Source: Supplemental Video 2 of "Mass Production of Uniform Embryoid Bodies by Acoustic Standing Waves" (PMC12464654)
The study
The authors use ultrasound standing waves from piezoelectric ceramics to gather human induced pluripotent stem cells (line NP0040-8) into embryoid bodies without a scaffold. After up to 24 h of ultrasound and further culture on a shaker, the aggregates are put through a small-molecule protocol (CHIR99021, then IWP2 and XAV939) meant to direct them towards cardiomyocytes.

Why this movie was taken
The file carries only its number as a caption. From the text and the frames it is most likely one of the recordings of live aggregates during the cardiac differentiation protocol, which the paper follows for about 20 days. The day of differentiation and the ultrasound frequency used are not stated. It is a single transmitted-light field with no fluorescent marker, showing many aggregates, some touching. Frame interval and playback speed are not given; there is no printed clock. Scale bar 100 µm.

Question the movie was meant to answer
Do the aggregates show any activity or change over the recording, and if so, which ones, where, and with what timing?

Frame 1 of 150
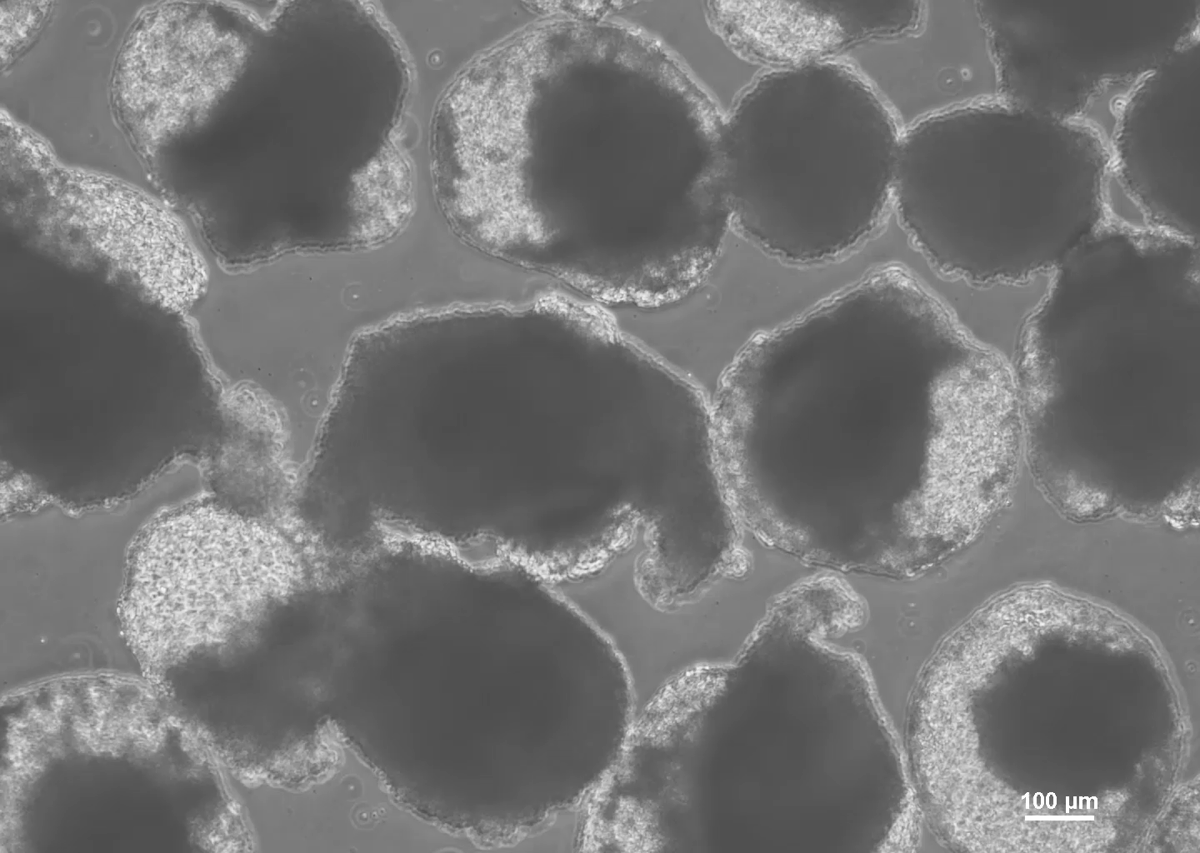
These human iPSC aggregates are multicellular tissues held together by cell-cell adhesion and the matrix they secrete. In the cardiac protocol, CHIR99021 inhibits GSK3 and so activates Wnt signalling, pushing cells towards mesoderm. IWP2 and XAV939 then block Wnt signalling to favour cardiac fate. In other work, the resulting cardiomyocytes depolarise spontaneously, calcium release drives their sarcomeres, and gap junctions spread the excitation, so a coupled patch shortens rhythmically and drags its passive neighbours along. The recording can test for that here, and for whether touching aggregates move together.

The aggregates are already well organised but uneven. Most have a dense body, too thick to pass much light, bounded by a smooth, thin rim that is probably an epithelium-like surface layer. Many also carry a translucent, granular cap or shell, which may be a thin-walled cyst or looser tissue; transmitted light cannot tell these apart, or identify cell types. The compact spheres are roughly 250 µm across, while the large, lobed central aggregate spans about 600 µm and may have arisen by fusion. Several neighbours touch or are joined by tissue bridges, which could carry force and, if the cells are coupled, excitation. One still frame cannot show whether any of them contracts.

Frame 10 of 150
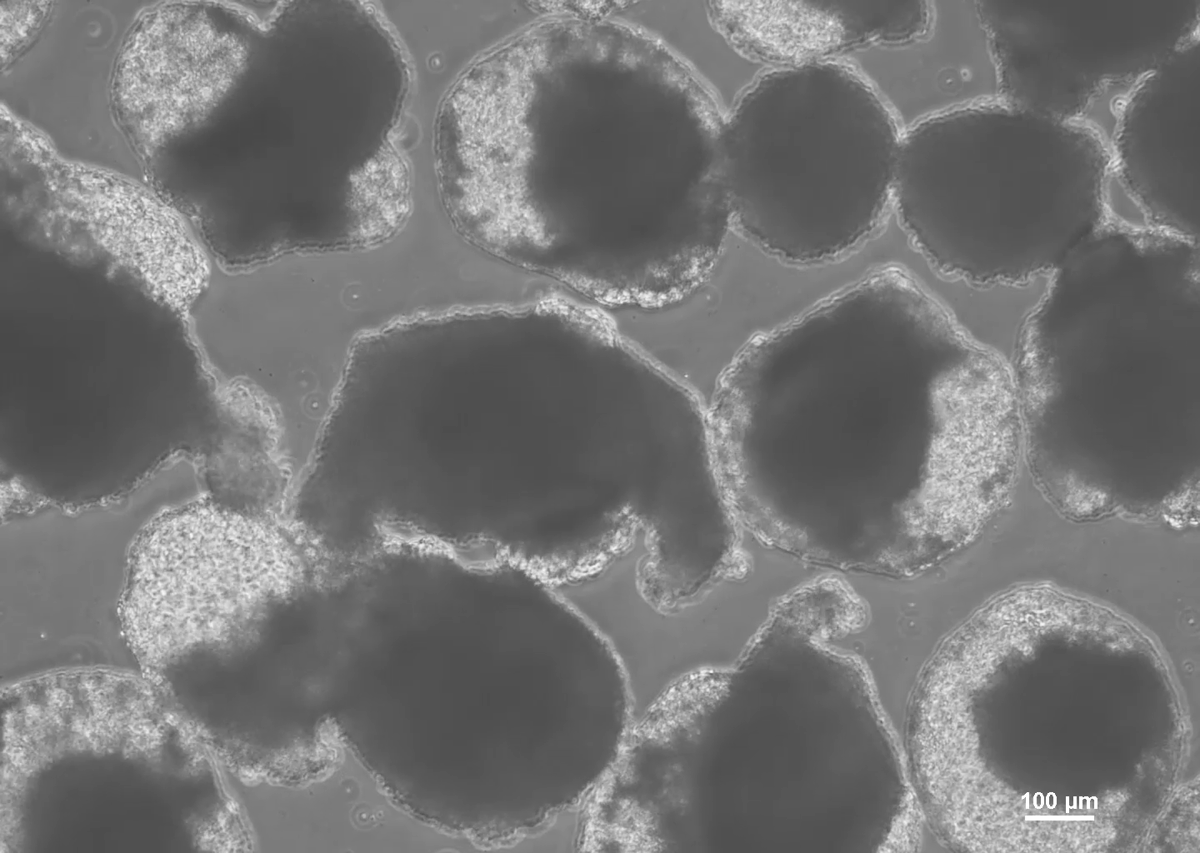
Two joined aggregates contract almost together, the one across the tissue bridge about a frame before the large central one, probably as cardiomyocytes in each shorten. From frame 8 the first draws its bridge-side margin and the bridge lobe about 10 µm away from the central body and lifts its granular cap. At frames 9 to 10 the central aggregate draws its flank beside the large neighbour inward by about 10 µm, sinks its upper rim and pushes its lower margin several micrometres toward the aggregate below. Inward and outward movement within one body suggests that a shortening region is deforming compliant tissue, rather than the whole mass shrinking.

The central lower corner is drawn about 3 µm toward the bridge, so the bridge transmits pull; one event cannot say whether it also carries excitation. Elsewhere, a shelled aggregate at the field edge, under the granular cap of the aggregate below, lifts its rim by about 5 µm from frame 6. The capped aggregate above slides back by several micrometres between frames 5 and 8, perhaps relaxing from an earlier contraction. The debris in the medium stays almost still, which argues against stage drift. Displacements without a return or repeat cannot yet establish beating.

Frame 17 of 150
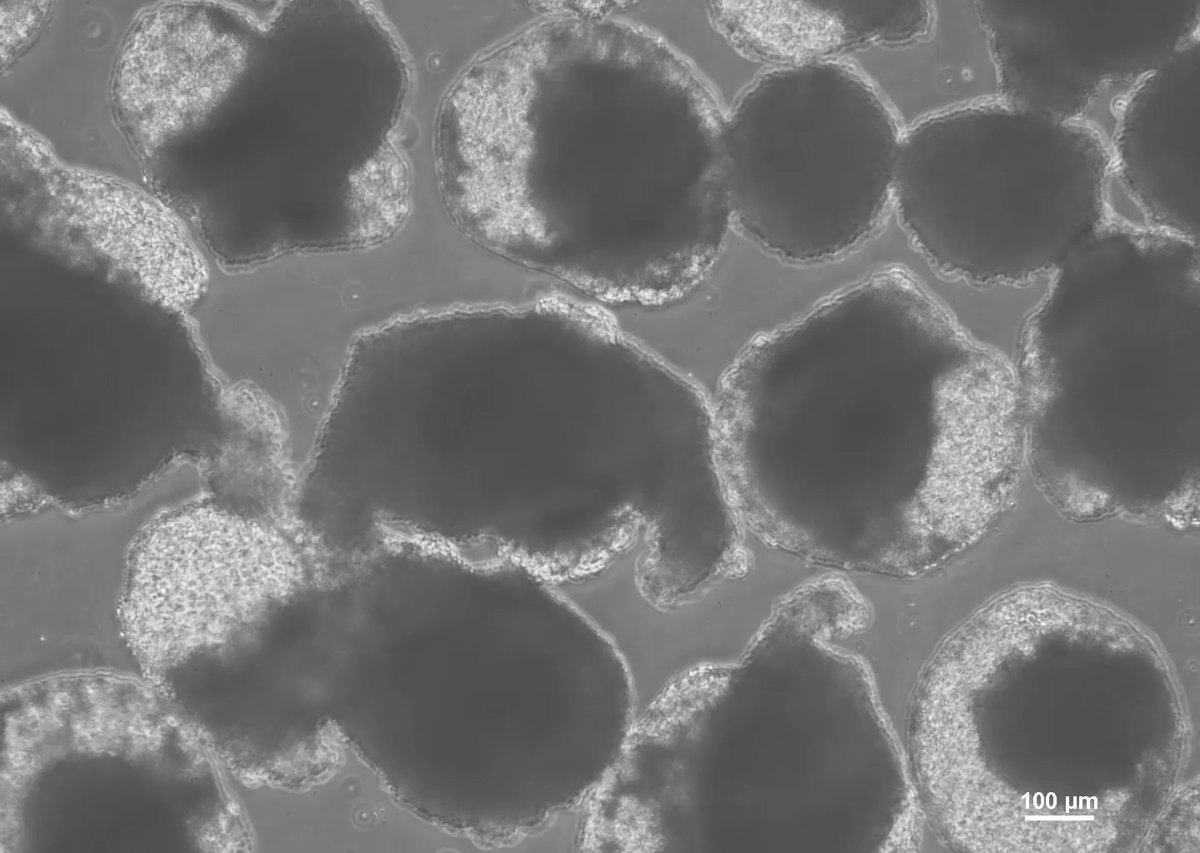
The two contracted aggregates relax while three more bodies begin to move. The central lower margin and flank recoil mainly at frames 13 to 15 and the flank is back by about frame 18, and the aggregate across the bridge lets its margin and bridge lobe return between about frames 14 and 17. A quick, reversible deformation fits a twitch better than migration or fusion. If cardiomyocytes are responsible, calcium is probably being pumped back into the sarcoplasmic reticulum while stretched matrix and passive tissue recoil.

The large capped neighbour deforms from frame 11. Its cap moves about 6 µm toward the far-side aggregate and holds there, while its lower margin is drawn slightly up and its central-side rim slightly down. It moves away from the central flank before that flank bulges back, so this is probably its own contraction. At frame 13 the aggregate below twitches: its narrow neck beside the granular cap jerks about 8 µm toward the next, hook-tipped aggregate and springs back by frame 17. The hook-tipped aggregate draws its far side down by several micrometres in the same frames. Those two touch, so one may be moving the other. Rhythm is not yet shown, and without a frame interval no duration in seconds can be given.

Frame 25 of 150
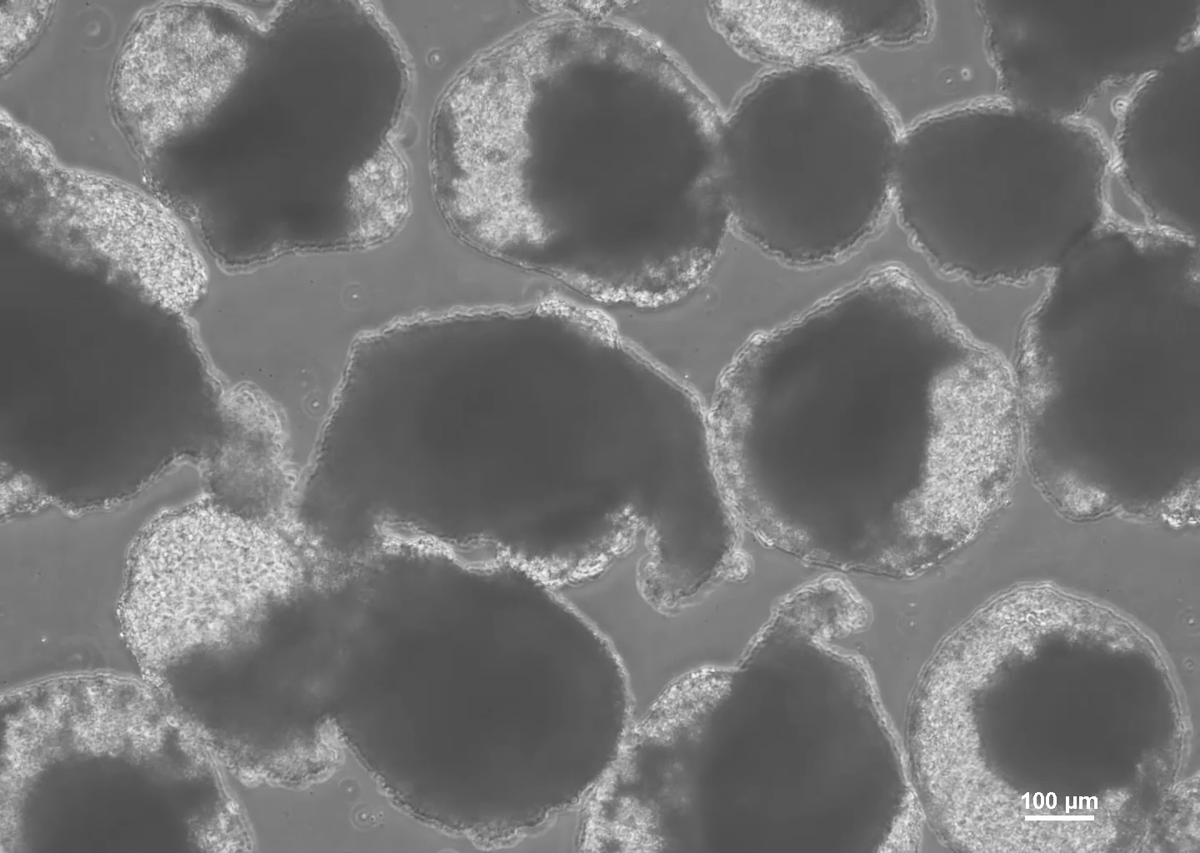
The central aggregate begins a second contraction around frame 24, with the same pattern and size as the first: its flank beside the large neighbour is drawn inward by about 10 µm and straightens, and its upper rim sinks slightly, after resting through about frame 22. The onsets near frames 9 and 24 are about 15 frames apart. Recurrence at the same site strengthens the case for beating cardiomyocytes, probably one excitable region firing again, though two events do not establish a regular rhythm. The large neighbour relaxes over about frames 20 to 25, its cap sliding back toward the central body, so the small shift of its rim along the flank is probably partly its own.

The capped aggregate above also contracts. From about frame 21, its cap texture shifts and its lower margin moves about 6 µm away from the attached compact sphere, whose contact side is drawn slightly after it. Because this starts before the central twitch, that twitch did not trigger it. It probably has its own pacemaker cells; its return has not yet been seen. An aggregate in the field corner beyond the other compact sphere changes shape from about frame 20, another possible contraction.

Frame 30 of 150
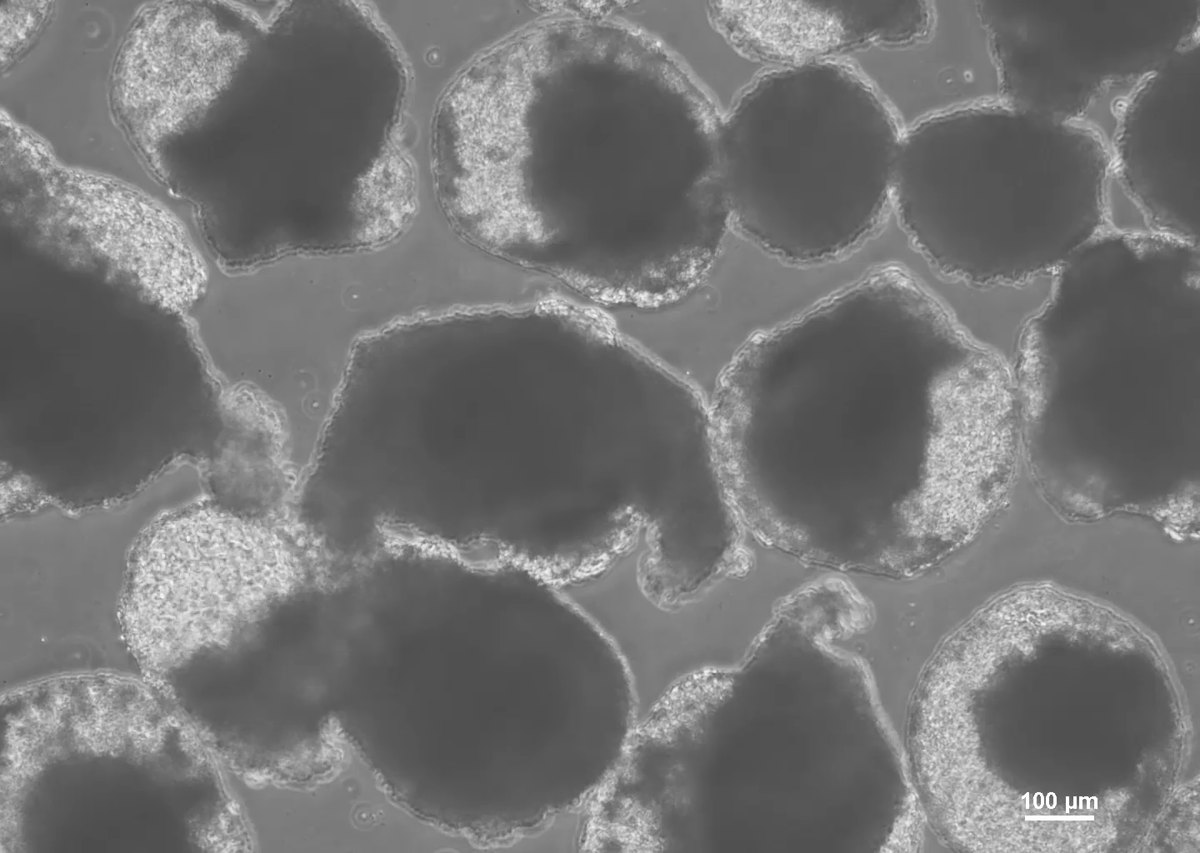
Four aggregates contract in quick succession while the central one relaxes, so many bodies are active, each with its own timing. From frame 27 the two-capped aggregate on the opposite side of the field indents at one corner and pushes its smaller cap outward by about 9 µm. By frame 29 the aggregate beyond the large capped neighbour draws its dense top down from the compact sphere and strands above it, exposing translucent tissue along its top and flank, while dense tissue near its lower margin shifts by almost 20 µm, the largest movement so far. Probably cardiomyocytes in the dense tissue shorten and push softer tissue aside. Both hold through frame 30. With no visible tissue path between them, this near-coincidence is more likely chance overlap of separate pacemakers than shared excitation, though one event each cannot settle that.

The aggregate below twitches again at frame 29, 16 frames after its first twitch, and its hook-tipped neighbour follows at frame 30, 17 frames after its own. Both therefore seem to repeat at close to the central aggregate's pace. The large capped neighbour hardly moves despite touching the far-side aggregate, so contact alone does not visibly make it contract.

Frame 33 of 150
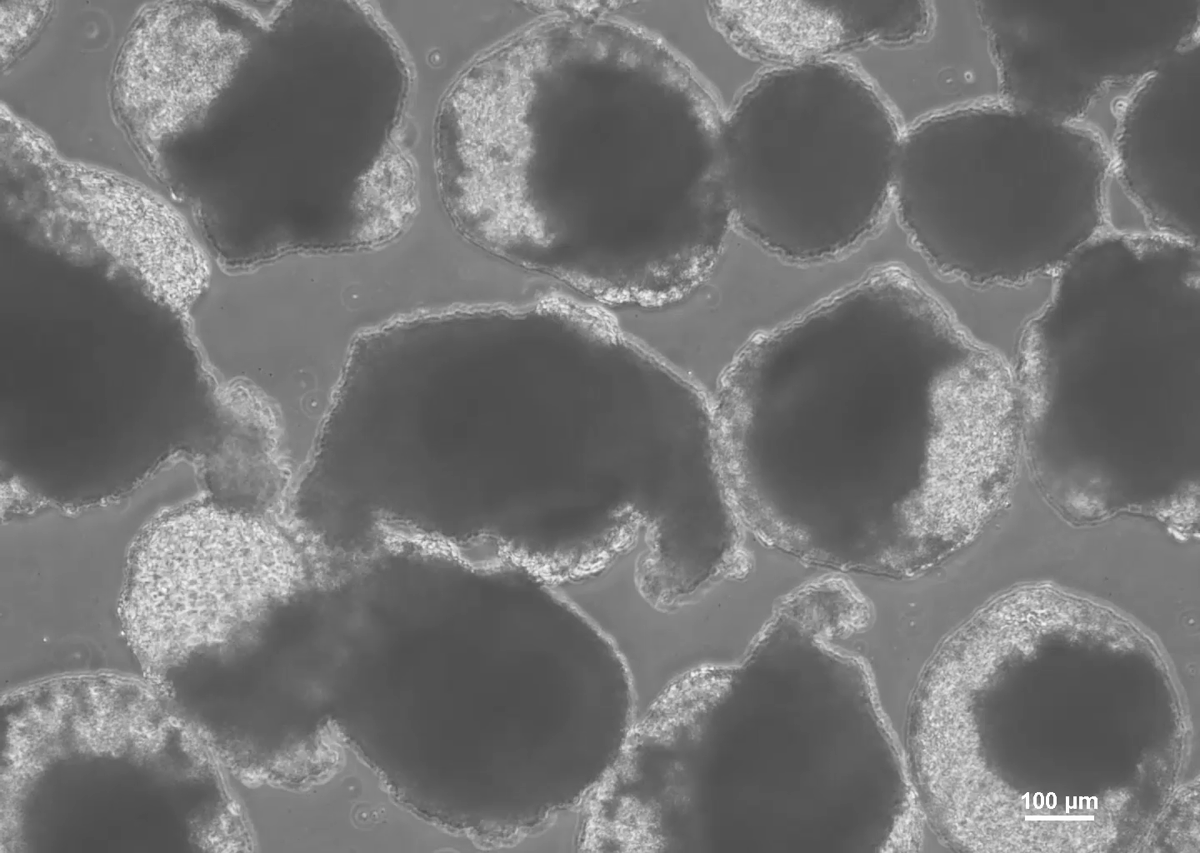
The aggregate across the tissue bridge contracts again, about 23 frames after its first event, so it probably has its own group of beating cardiomyocytes. By frame 31 it draws in its bridge-side margin, the bridge lobe follows by about 10 µm, and its granular cap lifts by about 6 µm. The shift is mostly over by frame 32 and persists at frame 33.

The central aggregate does not twitch with it: its flank beside the large neighbour finishes bulging back to rest. Its lower corner moves toward the bridge, partly by its own recoil and probably partly because the bridge tows it. The first contractions of these two bodies came a frame apart, but this one comes alone, so a bridge-side contraction does not by itself trigger a central twitch.

The aggregate below springs back within about three frames of its twitch at frame 29. The aggregate beyond the large capped neighbour and the two-capped one largely keep their contracted shapes. The capped aggregate above slides back toward the compact sphere by several micrometres, relaxing after a hold of about ten frames.

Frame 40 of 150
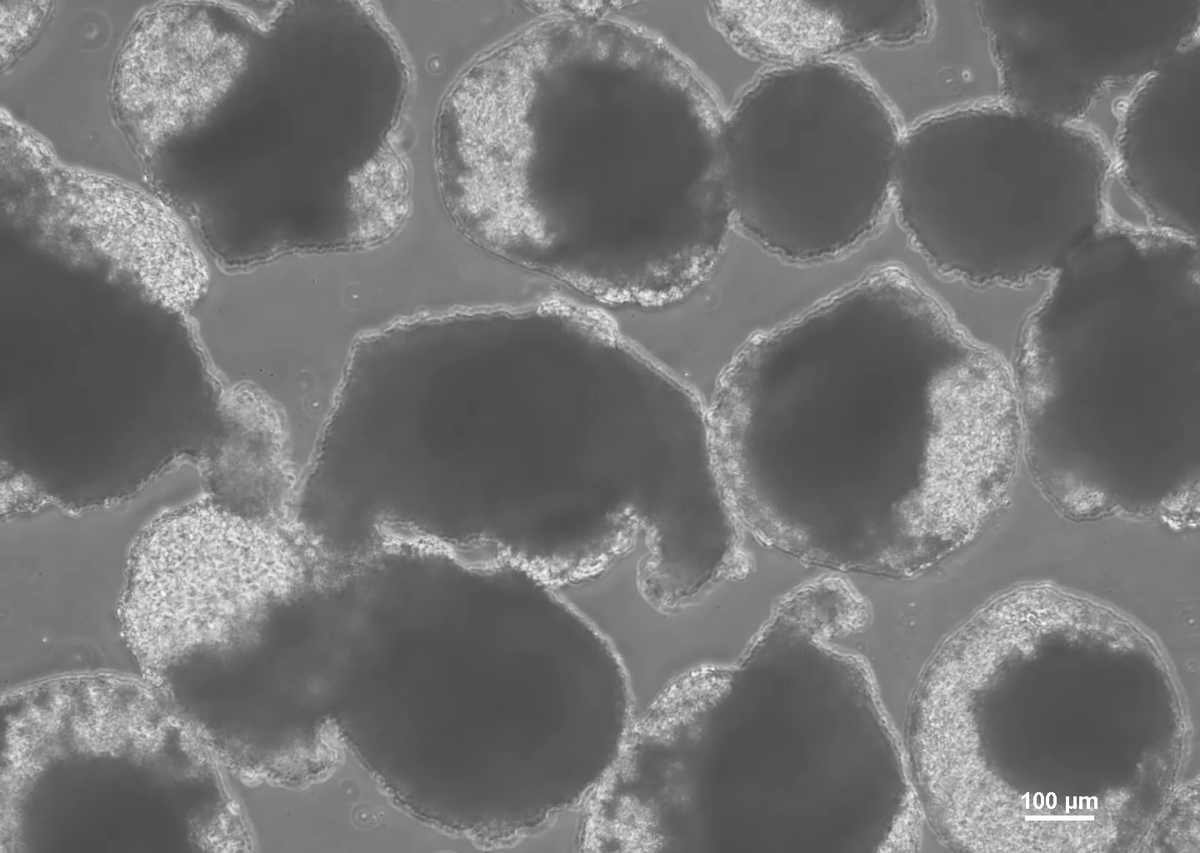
The central aggregate begins a third contraction at about frame 39 or 40, after resting through most of this interval. Its upper rim sinks and its flank beside the large neighbour is again drawn inward. Onsets near frames 9, 24 and 39 make two intervals of about 15 frames, which now supports a regular rhythm, as expected of a cardiomyocyte pacemaker region, though the rate in seconds remains unknown.

Before that, the other active bodies relax. The aggregate across the bridge moves its margin and bridge lobe back toward the central aggregate, whose lower corner follows, supporting passive towing. The two-capped aggregate draws its smaller cap back in and regains its bumpy lower margin, mostly by about frame 37. The aggregate beyond the large capped neighbour raises its dense top toward the strands above and covers the exposed translucent tissue. These reversals make twitches more likely than lasting rearrangement, but repeats are needed to measure each body's own rhythm.

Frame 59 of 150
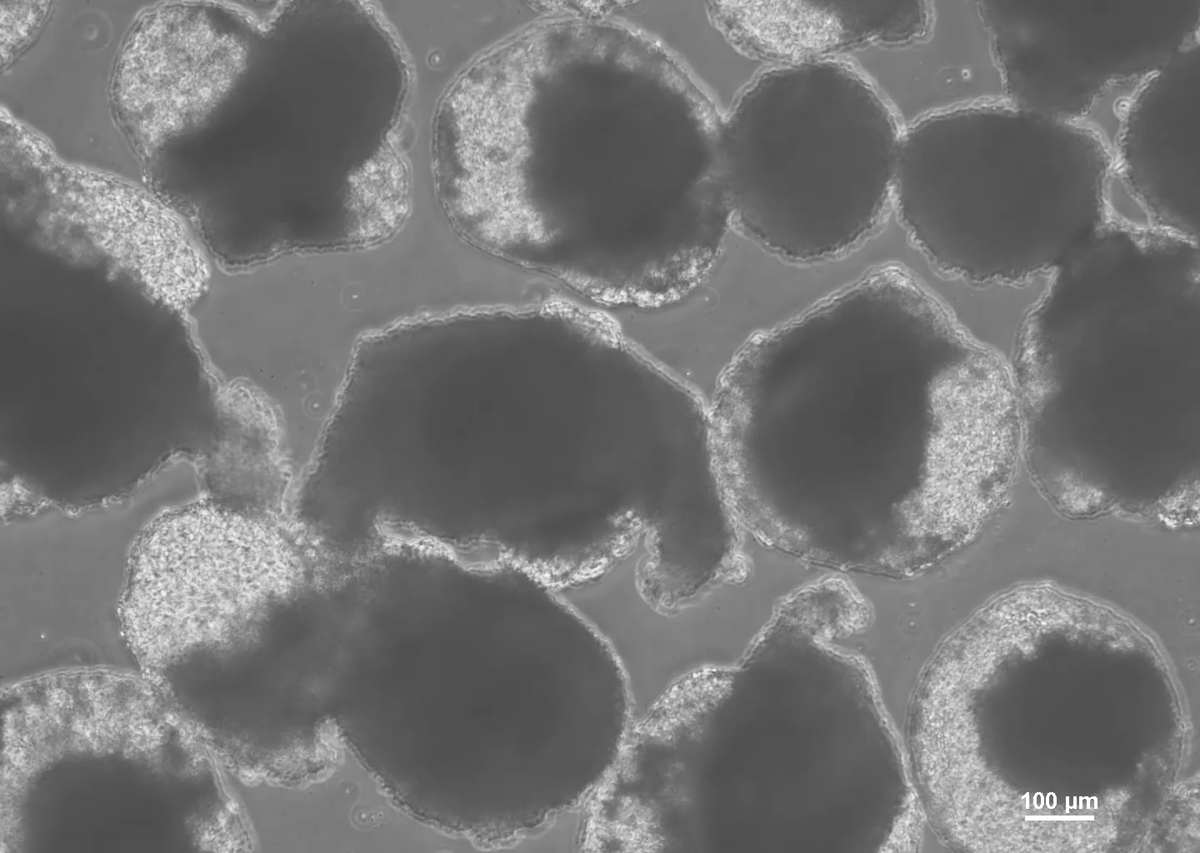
Most aggregates in the field repeat their contractions, each on its own cycle. The central one relaxes by about frame 47, rests through 53, contracts for a fourth time at frames 54 to 55 and is recoiling at 59, which keeps its roughly 15-frame rhythm at an unchanged size of about 10 µm. The aggregate across the bridge contracts at frame 53, 22 frames after its second event and again just one frame before the central body. Its onsets near 8, 31 and 53 give a regular cycle of about 22 to 23 frames, slower than the central one.

The aggregate below twitches at frame 45, keeping 16-frame intervals, and its hook-tipped neighbour at 47, keeping 17. Their lag has grown from almost nothing to two frames, which suggests that two touching bodies are paced separately. The capped aggregate above contracts at about 49 to 50, some 28 frames after its previous onset, and holds. The corner aggregate repeats at 51, about 31 frames after its first event, and the shelled aggregate at the field edge at about 55, roughly 49 after its own. Another partly visible aggregate, touching the top of the compact sphere joined to the capped one, shifts by a few micrometres at about 42 and returns by 49 or so. The two-capped and far-side aggregates rest.

